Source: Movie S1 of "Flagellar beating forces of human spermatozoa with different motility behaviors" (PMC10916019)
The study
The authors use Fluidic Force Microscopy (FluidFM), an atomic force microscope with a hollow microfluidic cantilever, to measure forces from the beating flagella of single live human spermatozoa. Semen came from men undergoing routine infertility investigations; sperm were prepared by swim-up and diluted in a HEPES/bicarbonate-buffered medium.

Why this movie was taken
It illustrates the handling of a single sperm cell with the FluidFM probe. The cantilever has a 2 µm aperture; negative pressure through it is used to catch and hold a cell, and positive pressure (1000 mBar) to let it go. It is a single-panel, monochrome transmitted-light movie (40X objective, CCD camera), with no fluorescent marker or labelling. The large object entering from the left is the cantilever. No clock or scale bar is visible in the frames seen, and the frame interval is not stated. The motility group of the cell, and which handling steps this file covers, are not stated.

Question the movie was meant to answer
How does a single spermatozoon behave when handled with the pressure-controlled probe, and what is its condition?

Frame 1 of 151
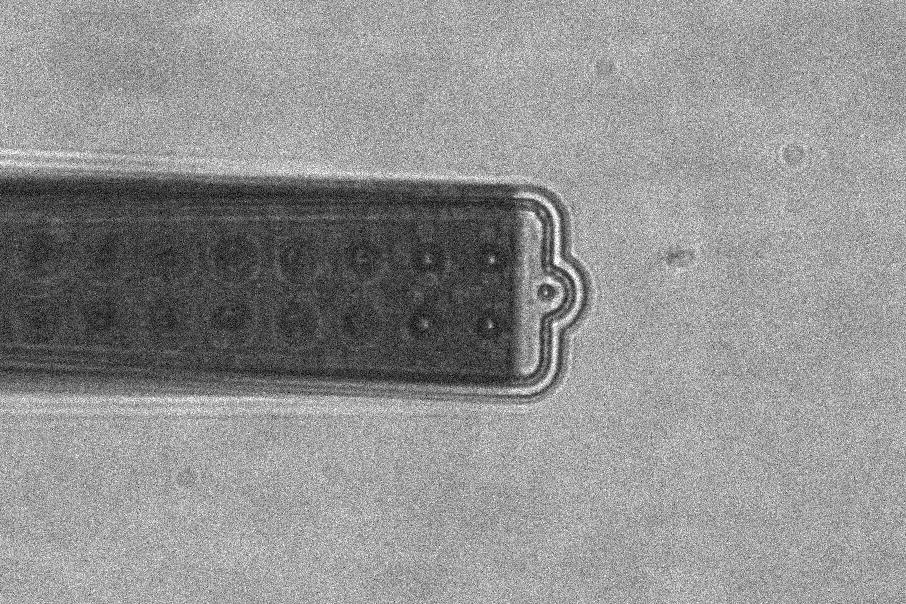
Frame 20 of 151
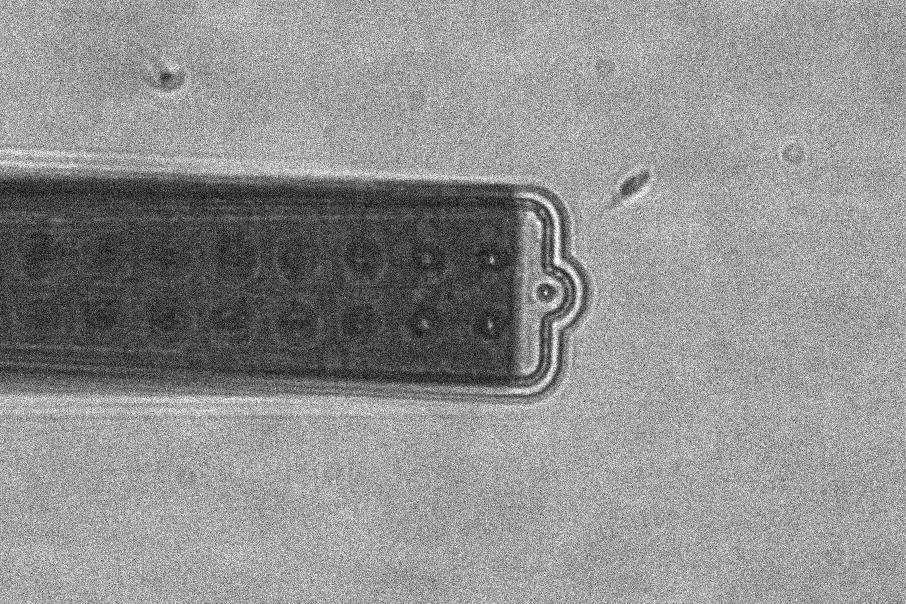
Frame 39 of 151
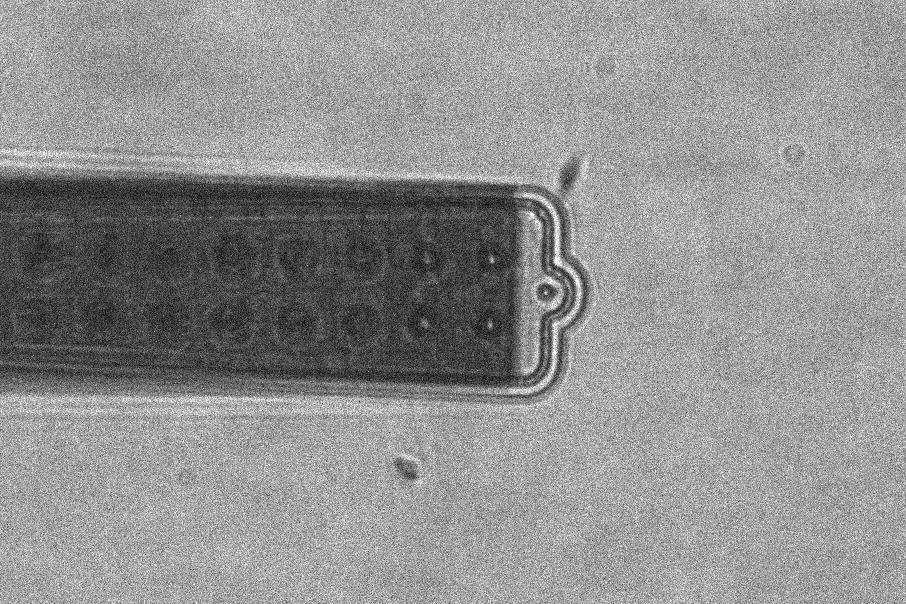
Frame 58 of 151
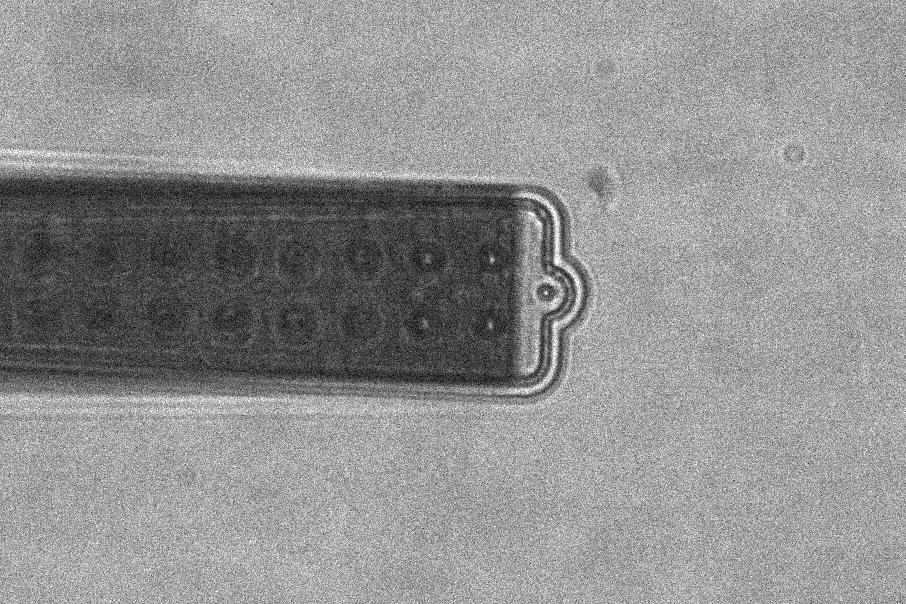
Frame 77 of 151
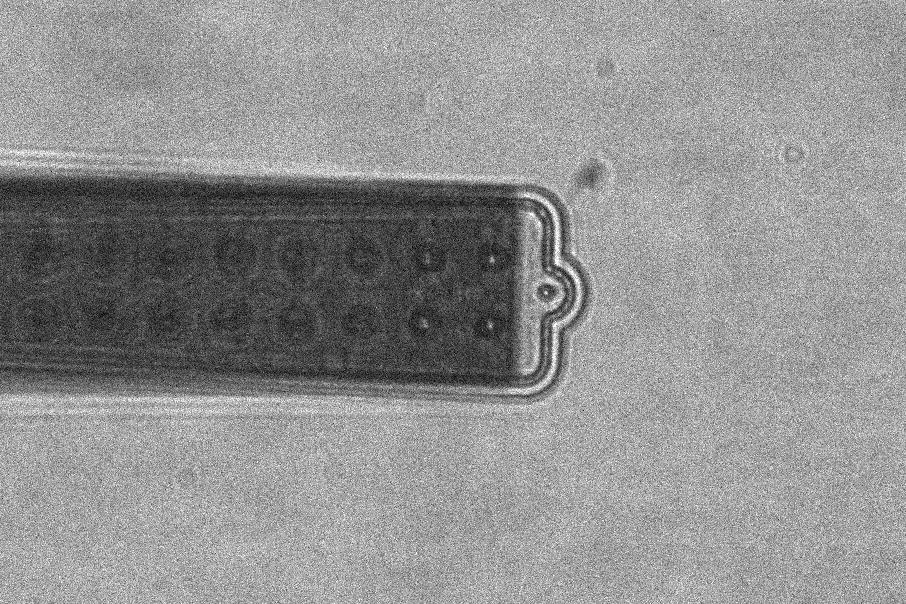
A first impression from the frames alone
Swing size seems to follow the tether's direction, not time. Seen: while the held cell points roughly forward (early frames), its head makes small swings of a few degrees. Beside the corner (about frames 40-109) it shifts about 11-12° per frame over arcs of 30-40°. After the cut, a probably identical cell again points about 28° off axis and swings over only about 10°. Its head is almost in the same place at frames 112 and 116. Inference: a return to small swings at the original direction argues against simple recovery or steady fatigue. The corner may act as a second pivot, the beat plane may lie differently relative to the image, or suction may differ. If geometry is the cause, the force measured from one cell would depend on how it happens to hang on the probe.

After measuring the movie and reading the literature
Held sperm swung less when pointing forward
In one movie, a sperm cell held by its tail on a hollow probe swung its head about four times less at the start, pointing forward, than later beside the probe's corner, and roughly half as much in nine frames after a cut, but direction, time, height and suction cannot be told apart.

What cannot be tested comes first. There is one movie, no pressure log, no height calibration and no beat-resolved video, and the recording is cut. Whether tether direction controls the swing is therefore open.

What is seen is narrower. A human sperm cell is held by its tail on a hollow cantilever, with the head pointing away from it. In the first 16 frames it points forward and its head angle scatters by 2.1°, after removal of slow drift. Scatter is 4.9° while the cell drifts sideways and 8.0° during 70 frames beside the corner. None of 55 corner windows of 16 frames is as quiet as the start. The mean distance of the head from the aperture hardly changes.

The return to small swings is weaker. Between frames 109 and 110 the probe image steps, its texture changes and a passing swimmer disappears, so time was lost. The cell, probably the same one, then points forward again for nine measured frames with a scatter of 4.05°. Plain SD finds no corner window so quiet (0 of 62), but the drift-free measure finds 6 of 62, and this scatter is greater than in any nine-frame window of the first forward stretch. Direction alone does not set the amplitude.

Direction and time change together before the cut and predict step size equally well (rho 0.48 and 0.51). A growth that saturates at frame 40 fits the whole record better than angle does.

My leading reading, at only about 35%, is a different height, tilt or roll of a three-dimensional beat. Net darkness of the head region, which motion blur should preserve, is 7.2 forward, 20.0 beside the corner and 7.1 forward again, so the cell's optical state does differ. Yet brightness does not fluctuate more when forward, and after the cut net darkness fluctuates no more than noise. These results count against simple rotation of the beat out of the image plane. Out-of-plane beating and rolling are known in mouse sperm. A second pivot at the corner is suggested by a circle fit but contradicted by the head's axis and by growth of the swing before the corner. Changed suction, changed vigour and sparse sampling remain possible.

The nearest known work is the source paper itself. It states that direction cannot be controlled, alters recorded amplitude, and is handled by taking the maximum. None of its seven figures separates data by orientation. What is left is a visible difference in one cell, of unknown cause and low interest.

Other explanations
Suction or attachment changed, about 22%. For: the paper lowers suction after capture; there is a cut; release follows. Against: mean radius is nearly constant. Untestable without a pressure log.

Cell vigour or time, about 18%. For: in frames 1-39 step size follows time (rho 0.51) as well as angle (0.48); over frames 1-118 a growth saturating at frame 40 fits better than angle (AIC 77.6 against 80.6); post-cut swing is above the first stretch. Against: linear time fits worse (85.7), and there is no trend within frames 40-109 (rho 0.04). The gap prevents exclusion.

Corner as second pivot or wall, about 12%. For: a circle fitted to corner positions centres near the corner (radius 51 px, 10-90% range 39-70; 2% under a simulated aperture pivot). Against: frames 1-39 also fit a short radius (102 px); head axis follows angle less steeply at the corner (slope 0.53 against 1.40), the reverse of a nearer rigid pivot; swing grows before the corner.

Undersampling or small samples, about 13%. For: successive corner positions are uncorrelated (lag-1 -0.01), heads are sometimes doubled, nearly the same position recurs at frames 112 and 116, and 6 of 62 corner windows match the post-cut stretch. Against: 0 of 55 corner windows match frames 1-16.

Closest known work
PMC10916019 (source, opened): nearest. Same experiment and same warning that orientation changes recorded amplitude. Left as new: only that visible head swing in one cell differs between two positions, cause unknown.

PMC6023239 (opened at passages): mouse sperm tethered by the head pivot about the attachment, with out-of-plane excursions (about 14 µm) similar to the in-plane envelope. Differs in species, head tethering and calibrated height.

PMC4354980 (opened at passages): tethered mouse sperm; head brightness oscillates with attempted rolls and head orientation sets spin direction. No test of swing against tether direction.

PMC5680276 (opened at passages): human sperm tethered by the head, rolling prevented, beat plane parallel to the surface, about 20 Hz. Differs in attachment.

PMC4876399 and PMC4667638 (not opened, abstracts only): free sperm along corners and surfaces.

Reference 27, the earlier mouse FluidFM paper, was not found by searching, so its orientation data are unchecked.

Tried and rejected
1. Linear drift as the source of corner swing: rejected for frames 1-16 against the corner.
2. Probe drift: at most about 0.1 px within segments.
3. Change of mean head distance: rejected as a large effect.
4. Corner pivot: circle fit suggestive, but contradicted by the head-axis slope and by early growth.
5. Seeing the pivot directly in mean and SD maps: tail too faint.
6. Separating angle from time: not possible (AIC angle 80.6, time 85.7, saturating time 77.6).
7. My earlier argument that relative brightness fluctuation is greater when forward: withdrawn, intervals overlap.
8. My earlier statement that no corner window matches the post-cut stretch: true for plain SD (0 of 62), false for the drift-free measure (6 of 62).
9. Frame rate: no clock; free swimmer about 25 px and released cell about 45 px per frame, but no rate claimed.

